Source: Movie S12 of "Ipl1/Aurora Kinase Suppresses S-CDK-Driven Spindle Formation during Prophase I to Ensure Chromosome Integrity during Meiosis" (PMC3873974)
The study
The authors deplete or inhibit the Aurora kinase Ipl1 in meiotic budding yeast (SK1 background), alone or with other cell-cycle regulators, and follow spindle pole bodies, spindles and chromosomes by time-lapse and in fixed cells.

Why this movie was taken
It tests the part played by Cdc5 polo kinase. The cells are ipl1-mn dmc1Δ cdc5-mn: Ipl1 and Cdc5 are both depleted in meiosis, and loss of Dmc1 leaves DNA breaks unrepaired, which activates the DNA damage response. Filming covers about 12 to 15 h of the meiotic time course; companion movies show dmc1Δ cdc5-mn cells and an earlier window (8 to 11 h). Top left: H2B-mCherry (DNA; labelled 594). Top right: Tub1-GFP (tubulin; labelled 523). Bottom right: merge, DNA magenta, tubulin green. Bottom left is empty. Maximum projections; 19 frames over 3 h by the printed clock, so about 10 min apart. Scale bar 5 µm. The caption's figure number does not match the published figures (probably Fig. 8E).

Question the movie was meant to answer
How do tubulin structures and nuclear DNA behave over these three hours when both Ipl1 and Cdc5 are depleted?

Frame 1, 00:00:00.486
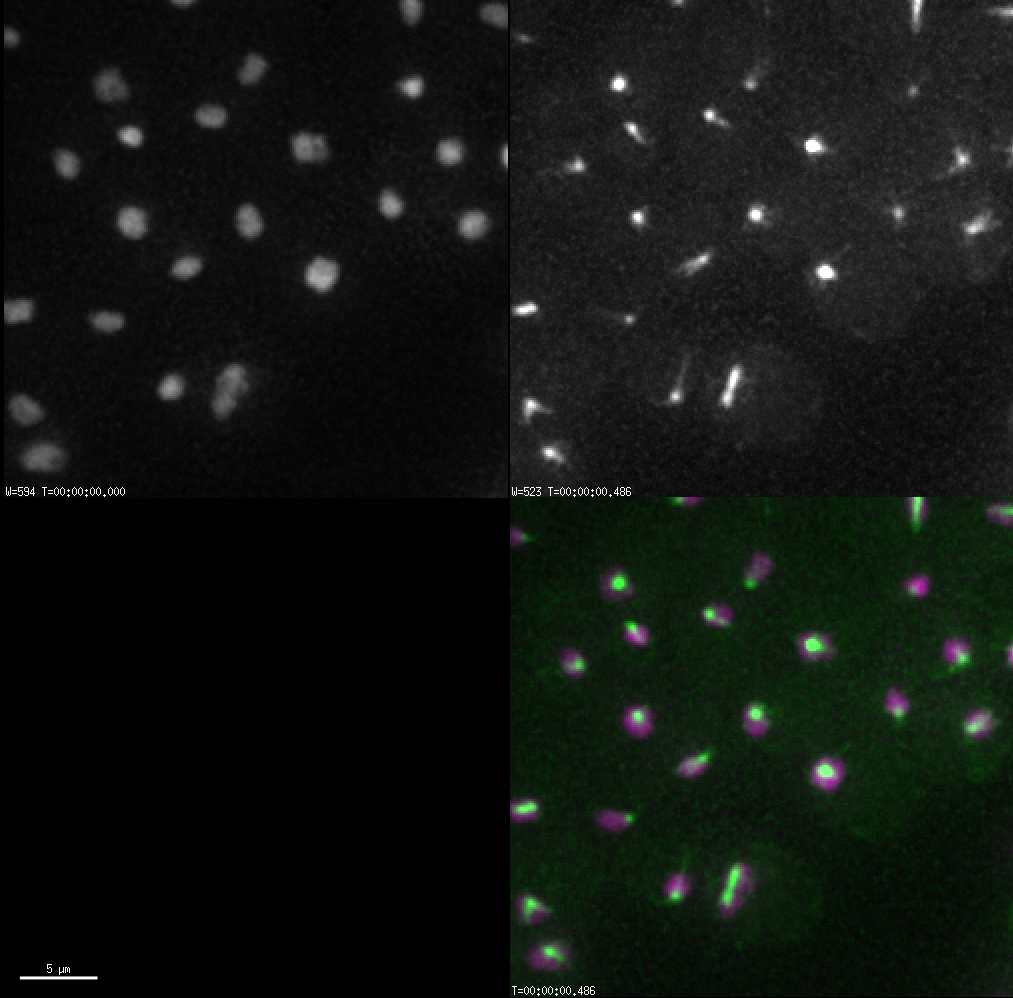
Each budding yeast cell carries one nucleus whose envelope stays intact, so its microtubules grow from spindle pole bodies (SPBs) embedded in that envelope. In meiotic prophase, the duplicated SPBs normally stay side by side while recombination proceeds. After prophase exit they separate and a bipolar spindle forms. Dmc1 loss leaves breaks unrepaired, and in other work the resulting checkpoint holds cells in prophase by restraining Ndt80, which drives expression of CDC5 and other exit genes. Aurora/Ipl1 has been implicated in keeping SPBs together during this wait, so the movie asks whether tubulin structures and DNA can still change when Polo/Cdc5 is depleted too.

At the start, most cells look prophase-like: H2B-mCherry marks one compact, undivided DNA mass per nucleus, and Tub1-GFP concentrates in a single focus on or beside it, often with short microtubules fanning out. These foci are probably SPBs that have not visibly separated, although without an SPB marker an end-on short spindle would look similar. The population is not uniform. A few nuclei hold a bar, the clearest about 2.5 µm long with brighter ends and lying along an elongated, lumpy DNA mass, consistent with a short bipolar spindle. No nucleus shows two clearly separated DNA masses joined by a long spindle.

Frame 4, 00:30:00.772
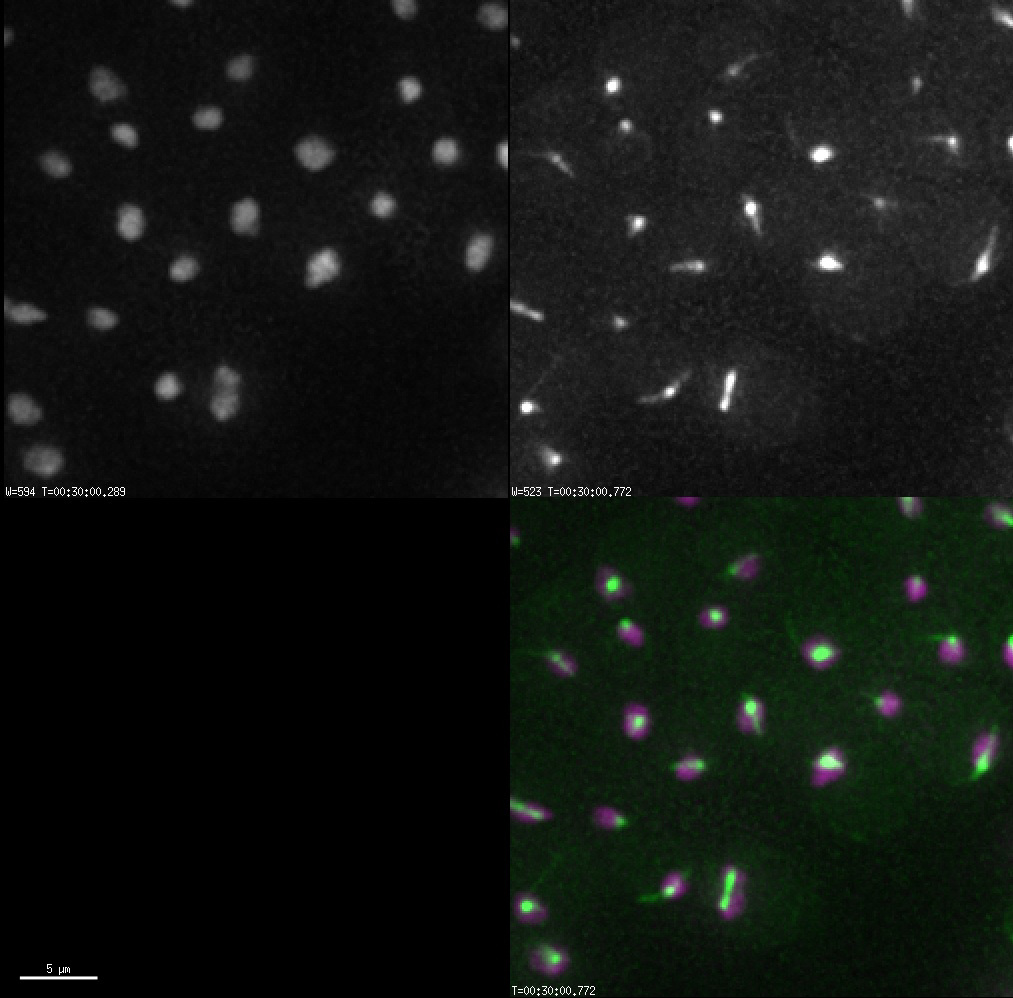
Over these 30 minutes most cells hold their prophase-like state while their microtubules keep remodelling. Each nucleus still has one DNA mass and usually one dominant Tub1-GFP focus, but the microtubules leaving it lengthen, shorten and swing within 10 minutes, as dynamic arrays on unseparated SPBs would. One large nucleus briefly shows a bar and then a compact focus again, so I would not count it as lasting SPB separation; tilting could explain it. Another nucleus stretches beside a long microtubule bundle, then rounds up, probably under cytoskeletal pulling.

Two nuclei keep spindle-like bars. The clearest pivots but stays near 2.5 µm; its DNA is now more clearly two-lobed yet still joined and no longer overall, so this is not anaphase. At the left edge, a second bar lengthens from about 2 to at least 2.5 µm, partly cut off, and its single DNA mass stretches with it. Short spindles without division fit Cdc5 loss, which in other work arrests cells before the meiotic divisions (PMC10987667). A neighbour near the right edge has grown a tapered array, bright at one end, along lengthening DNA, which could be one-sided microtubule growth or a tilted spindle.

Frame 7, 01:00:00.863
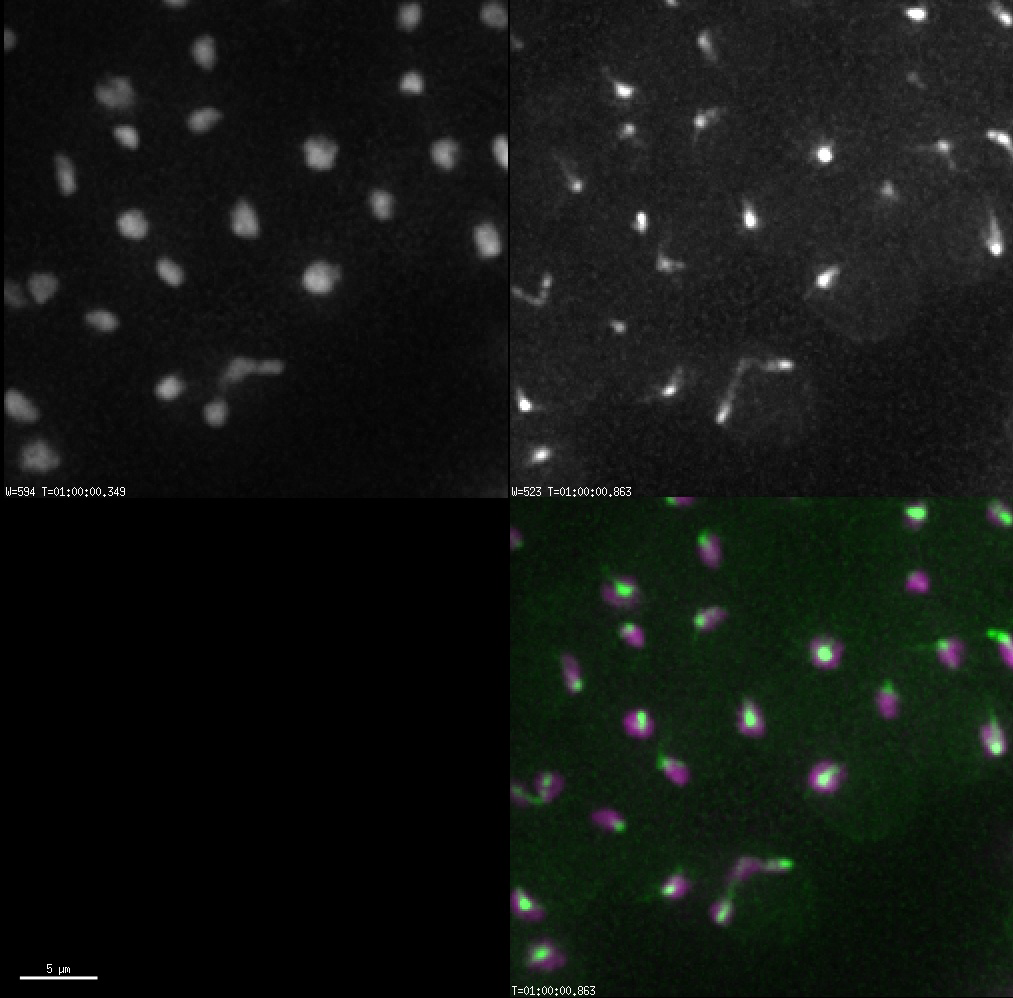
Both nuclei that already held clear bars now elongate their spindles and pull their DNA apart. In the first, the microtubules splay into two strands, then the bar roughly doubles to 4–5 µm, and by 01:00 the array runs about 7 µm around a sharp bend, with two bright end bars joined by dimmer microtubules. H2B-mCherry follows as a lumpy strand, leaving a round mass at one end and a bent, drawn-out mass along the rest. At the left edge, the DNA becomes two masses by 00:50 on a bundle of at least 3.5 µm; by 01:00 that bundle has an elbow with one arm lying on the larger mass. The bends may mean a bipolar spindle buckling inside the cell, or more than two active poles; without an SPB marker I cannot tell.

Without Dmc1 few crossovers should link homologs, so a spindle could part them without cohesin cleavage; incomplete Cdc5 depletion is another explanation. Faulty attachments after Ipl1 loss, or the loss of sister mono-orientation reported for Cdc5 depletion (PMC10987667), could add to the inequality.

Most nuclei still keep one DNA mass and one main Tub1-GFP focus. The tapered array near the right edge collapses to a focus and regrows from one bright end, which favours one-sided microtubule growth over a stable bipolar spindle.

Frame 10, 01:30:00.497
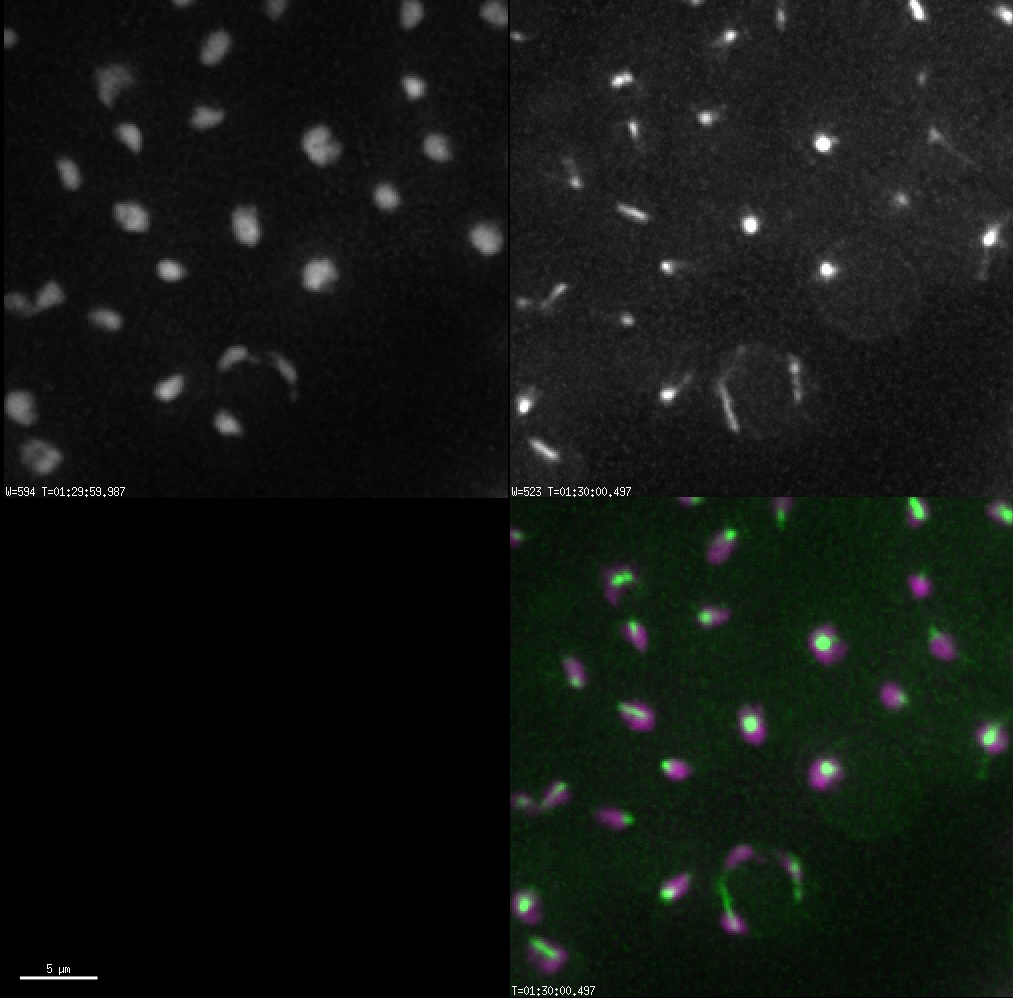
The first dividing cell now loses its continuous spindle. At 01:10 its microtubules form a V, and H2B-mCherry already lies in three masses, one at each end and one at the bend, so the chromosomes are partitioned unequally. By 01:20 the link is mostly gone: two separate bars lie on opposite sides of the cell, with a short faint bundle beside the third mass, and ten minutes later the bars are roughly 3 µm or more long. Three DNA masses at three corners of one array suggest a multipolar spindle. Meiosis II-like spindles rebuilt after midzone disassembly, or remnants of a broken spindle, remain possible without SPB markers. The left-edge nucleus takes a similar course: by 01:20 its elbowed array has resolved into two bars, one on each DNA mass, while the masses stay joined by a thin bridge.

A few other nuclei now organise bars. One left of centre converts its focus into a bar about 2 µm long that persists from 01:10 while rotating, and one near the lower left does so by 01:30; neither DNA mass divides. These are probably SPBs separating into short spindles, suggesting that lacking Cdc5 does not block this step, though residual Cdc5 is possible. An upper-left nucleus forms a bar that then shortens to two close foci, so its spindle may be unstable or tilting. Most other nuclei keep a single focus.

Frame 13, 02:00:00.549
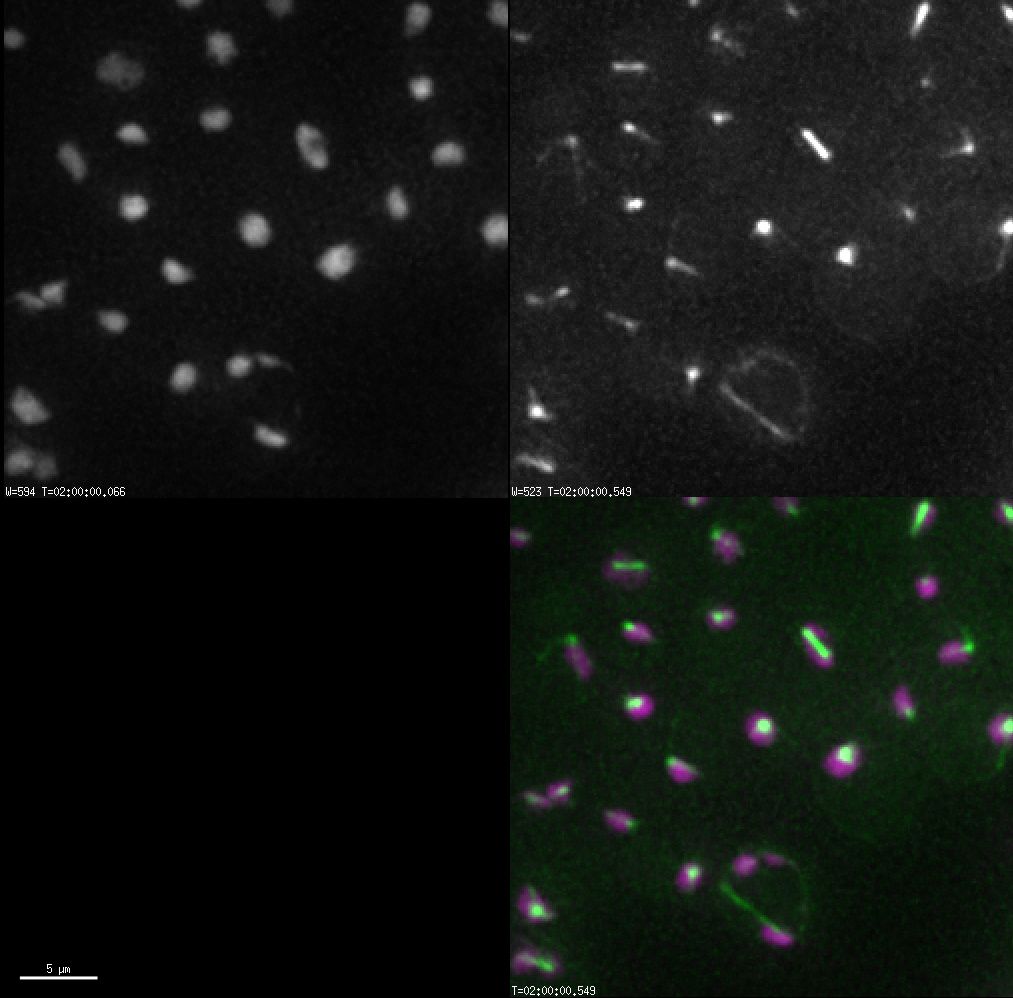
More nuclei now assemble short bipolar spindles, but none newly enters anaphase. A large nucleus above the centre, which had kept one compact Tub1-GFP focus, lengthens it to an oval, then a bar of about 2 µm, then 2.5 µm within 30 minutes, and its single DNA mass stretches alongside; the SPBs have probably separated. The upper-left spindle reappears and lasts, reaching about 3 µm before returning to about 2 µm, so its earlier shortening was not a permanent collapse. The bar left of centre shortens to close foci by 02:00, through tilting or spindle instability. The lower-left spindle persists while its DNA becomes two-lobed but stays joined.

In the first dividing cell, one bar lengthens steadily to nearly 6 µm while the bar opposite fades to thin curved microtubules. A third bundle of about 2 µm shows clearly by 01:40 beside the paired DNA masses, which supports more than two active poles. The long bar carries a clear DNA mass at only one end, and the other two masses draw together across the cell, so spindle elongation is not distributing chromosomes evenly. The left-edge nucleus keeps its two joined masses, with short microtubule bars still at an angle on them. Most other nuclei retain one focus.

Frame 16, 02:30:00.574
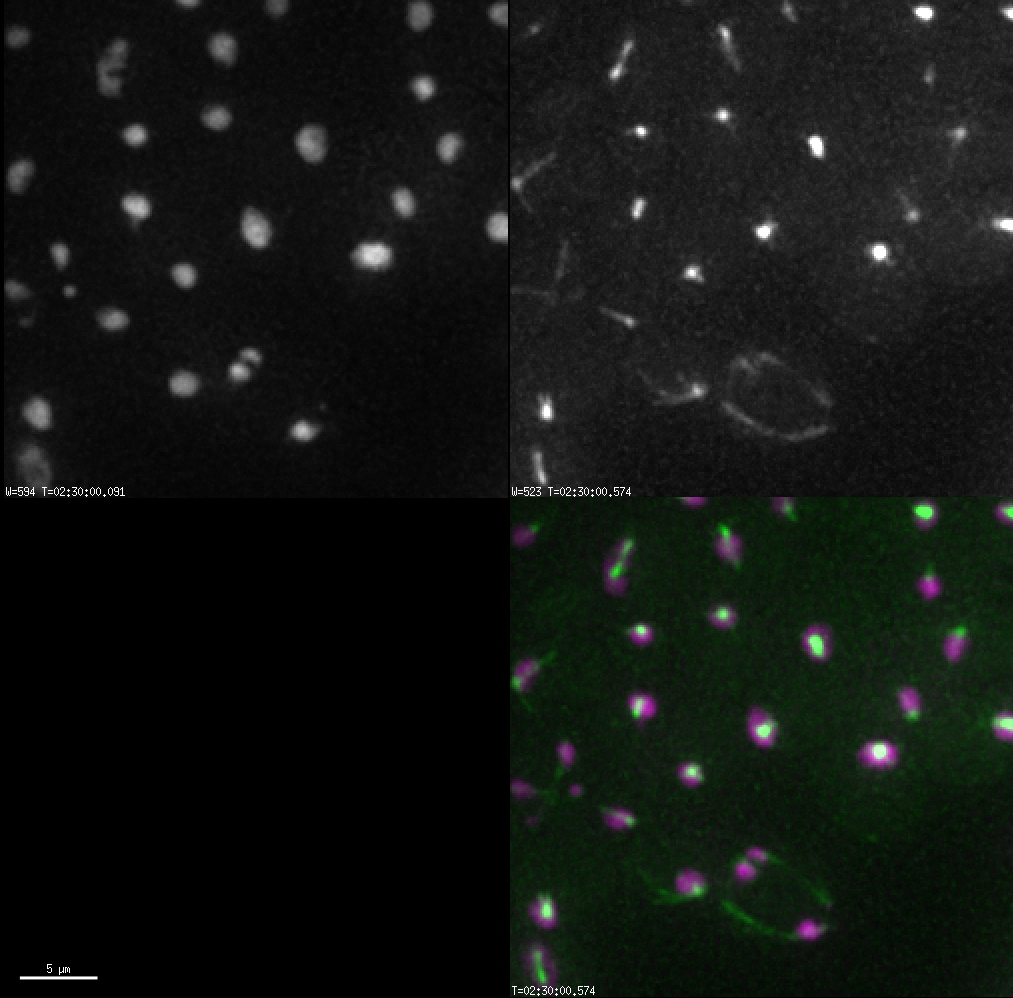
The left-edge nucleus resumes division and breaks its DNA into unequal pieces. Its joined masses stretch apart from 02:10, when a small piece separates, and by 02:20 H2B-mCherry lies in about four pieces, one tiny. At least three microtubule arms meet among them: the longest runs toward the brightest piece, one toward the second mass and a faint short one toward the tiny piece. This favours a multipolar spindle pulling chromosomes in several directions; a disordered second division or fragmentation of a failed first anaphase is also possible. The arms dim by 02:30 while the pieces stay apart. In the earlier dividing cell, the long bundle bends and reaches about 7 µm while dimming. The three DNA masses round up but stay two on one side, one on the other.

The other spindles do not progress to anaphase. The one above the centre shortens to about 1.5 µm and its DNA rounds up, through tilting or loss of length; the bar left of centre re-forms, then shortens. The upper-left DNA stretches along its spindle without dividing. In several undivided nuclei, long one-sided microtubules fan out, and one such nucleus stretches, rounds up and moves about 3 µm, probably pulled by cytoplasmic microtubules or actin-linked forces.

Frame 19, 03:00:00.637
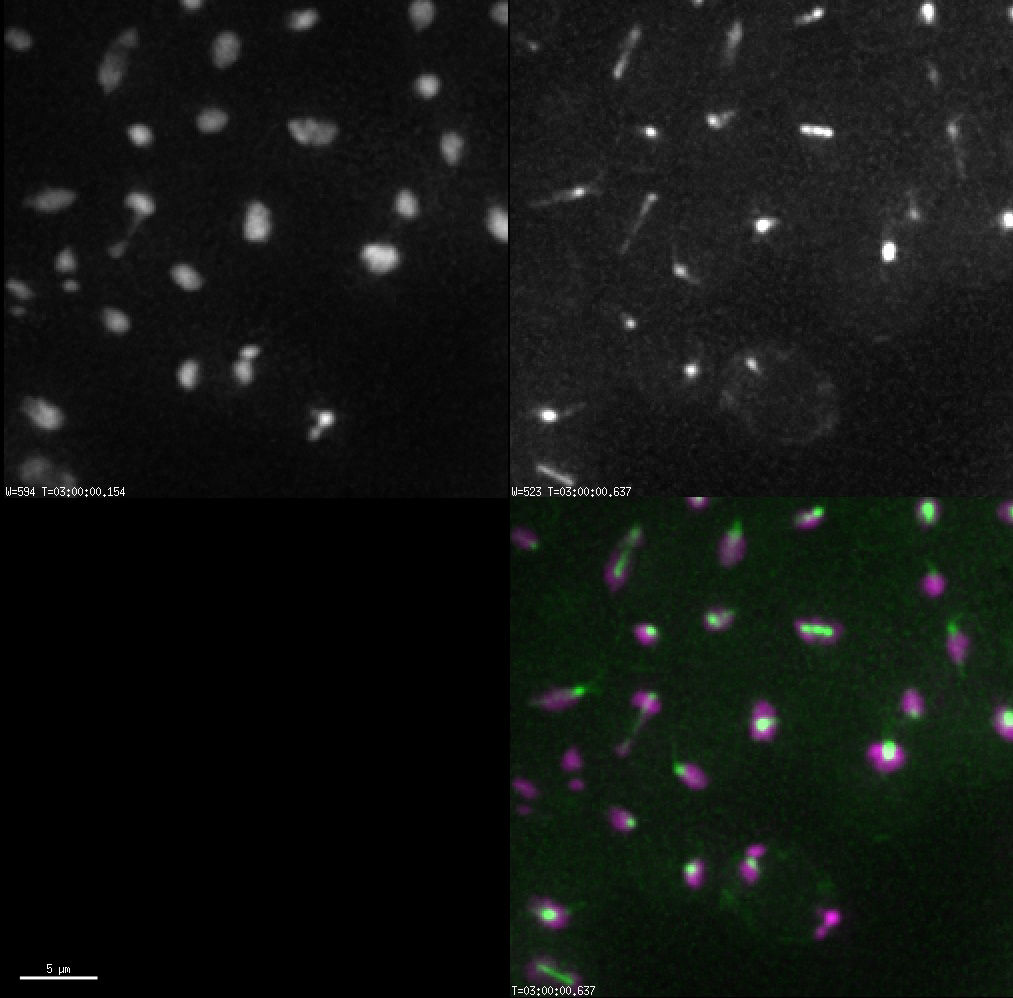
A third nucleus now starts to divide unequally, while the two earlier dividers dismantle their spindles. The nucleus left of centre, whose spindle had repeatedly shortened, elongates it from under 2 µm to nearly 4 µm, mostly within ten minutes. A small DNA mass is drawn away from the main mass on a thin strand, so short-spindle cells can still leave their apparent stall. Few crossovers, faulty attachments without Ipl1, or residual Cdc5 remain possible causes.

In the first dividing cell the long bundle vanishes, leaving faint tubulin around the periphery and one small focus on the paired DNA masses; the lone mass across the cell becomes unequally lobed. The left-edge cell also loses its bundles, and its DNA stays in unequal pieces. Both probably exit division without an even partition.

The above-centre spindle returns to 2 µm, so its loss of length was not a permanent collapse; it may have tilted or regrown. The upper-left spindle lengthens to about 3.5 µm with its DNA stretched alongside but still in one piece. The bright nucleus right of centre shows a clear bar for two frames, then a compact signal, probably a spindle tilting. Most other nuclei keep one DNA mass and one focus, so across three hours some cells lacking both kinases assemble spindles late, with little division.

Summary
Budding yeast build spindles inside an intact nuclear envelope, once the duplicated SPBs separate. Here unrepaired breaks (dmc1Δ) should favour prophase arrest, while Ipl1 and Cdc5 are depleted. At 00:00 most nuclei hold one DNA mass and one Tub1-GFP focus, probably unseparated SPBs, and a few carry short bars. Microtubules at these foci keep growing, shrinking and swinging.

By 01:00 the two nuclei with the clearest bars have elongated them, one to about 7 µm around a bend, and are parting their DNA unevenly. By 01:10 the first holds three DNA masses at the corners of a V-shaped array, which then separates into bars. The left-edge nucleus carries two angled bars on joined masses, then breaks into about four unequal pieces by 02:20 along at least three microtubule arms. Both arrays look multipolar, and both lose their long bundles by 03:00. Meanwhile, from about 01:10, several large nuclei replace the focus with a bar of 2–3 µm. Most of these bars persist or recur without DNA division, although one nucleus begins an unequal division just before 03:00. Most other nuclei remain undivided with one focus.

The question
Partly answered. With both kinases depleted, short spindles still form in a minority of cells, about six clearly (for example 01:30, left of centre and lower left; 03:00, above centre) and a seventh briefly. So normal Cdc5 levels are apparently not essential for spindle formation when Ipl1 is also depleted. DNA usually stays in one mass that stretches or becomes lobed along the spindle. Three nuclei divide unequally (01:00, 01:10, 02:20, 03:00), two of them on bent or many-armed arrays; both then lose their long bundles. Most nuclei keep a single focus.

The movie alone cannot show that Ipl1 loss causes spindle formation. The companion movie of dmc1Δ cdc5-mn cells at 12 h supports it: over four hours almost no nucleus there carries tubulin longer than 1.6 µm (0.3% of observations against 13% here) and no DNA divides. This fits other work in which Ipl1 prevents spindle assembly in prophase I (PMC5733479). Still missing are an SPB marker and a measure of residual Cdc5, and bars may tilt out of view.

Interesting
1. Nuclei that form spindles tend to be large and lumpy (about 3.5–5 µm² in projection), whereas many that never do are small (mostly 2.3–3.1 µm²), some with dim foci and long one-sided microtubules. The small ones may not have entered meiosis, which would inflate the apparent arrest. Moderately sure. Test: score Zip1-GFP and DNA content alongside Tub1.

2. Spindles elongate and DNA separates despite Cdc5 depletion, which in other work arrests cells before division (PMC10987667). Missing crossovers could let homologs part without cohesin cleavage, or Cdc5 may remain. The division is clear, the cause uncertain. Test: image Rec8-GFP and GFP-marked centromeres, add non-cleavable Rec8, and blot Cdc5.

3. In the first dividing cell, bundles and DNA follow the rim of a faint round body about 6–7 µm across (01:30, 02:30). At 00:00 the body holds clearly more tubulin signal than the space outside, so it is more likely the cell itself, with the bundles bent along its cortex, than a vacuole. Moderate confidence. Test: film with vacuole-membrane and plasma-membrane markers in full z-stacks.

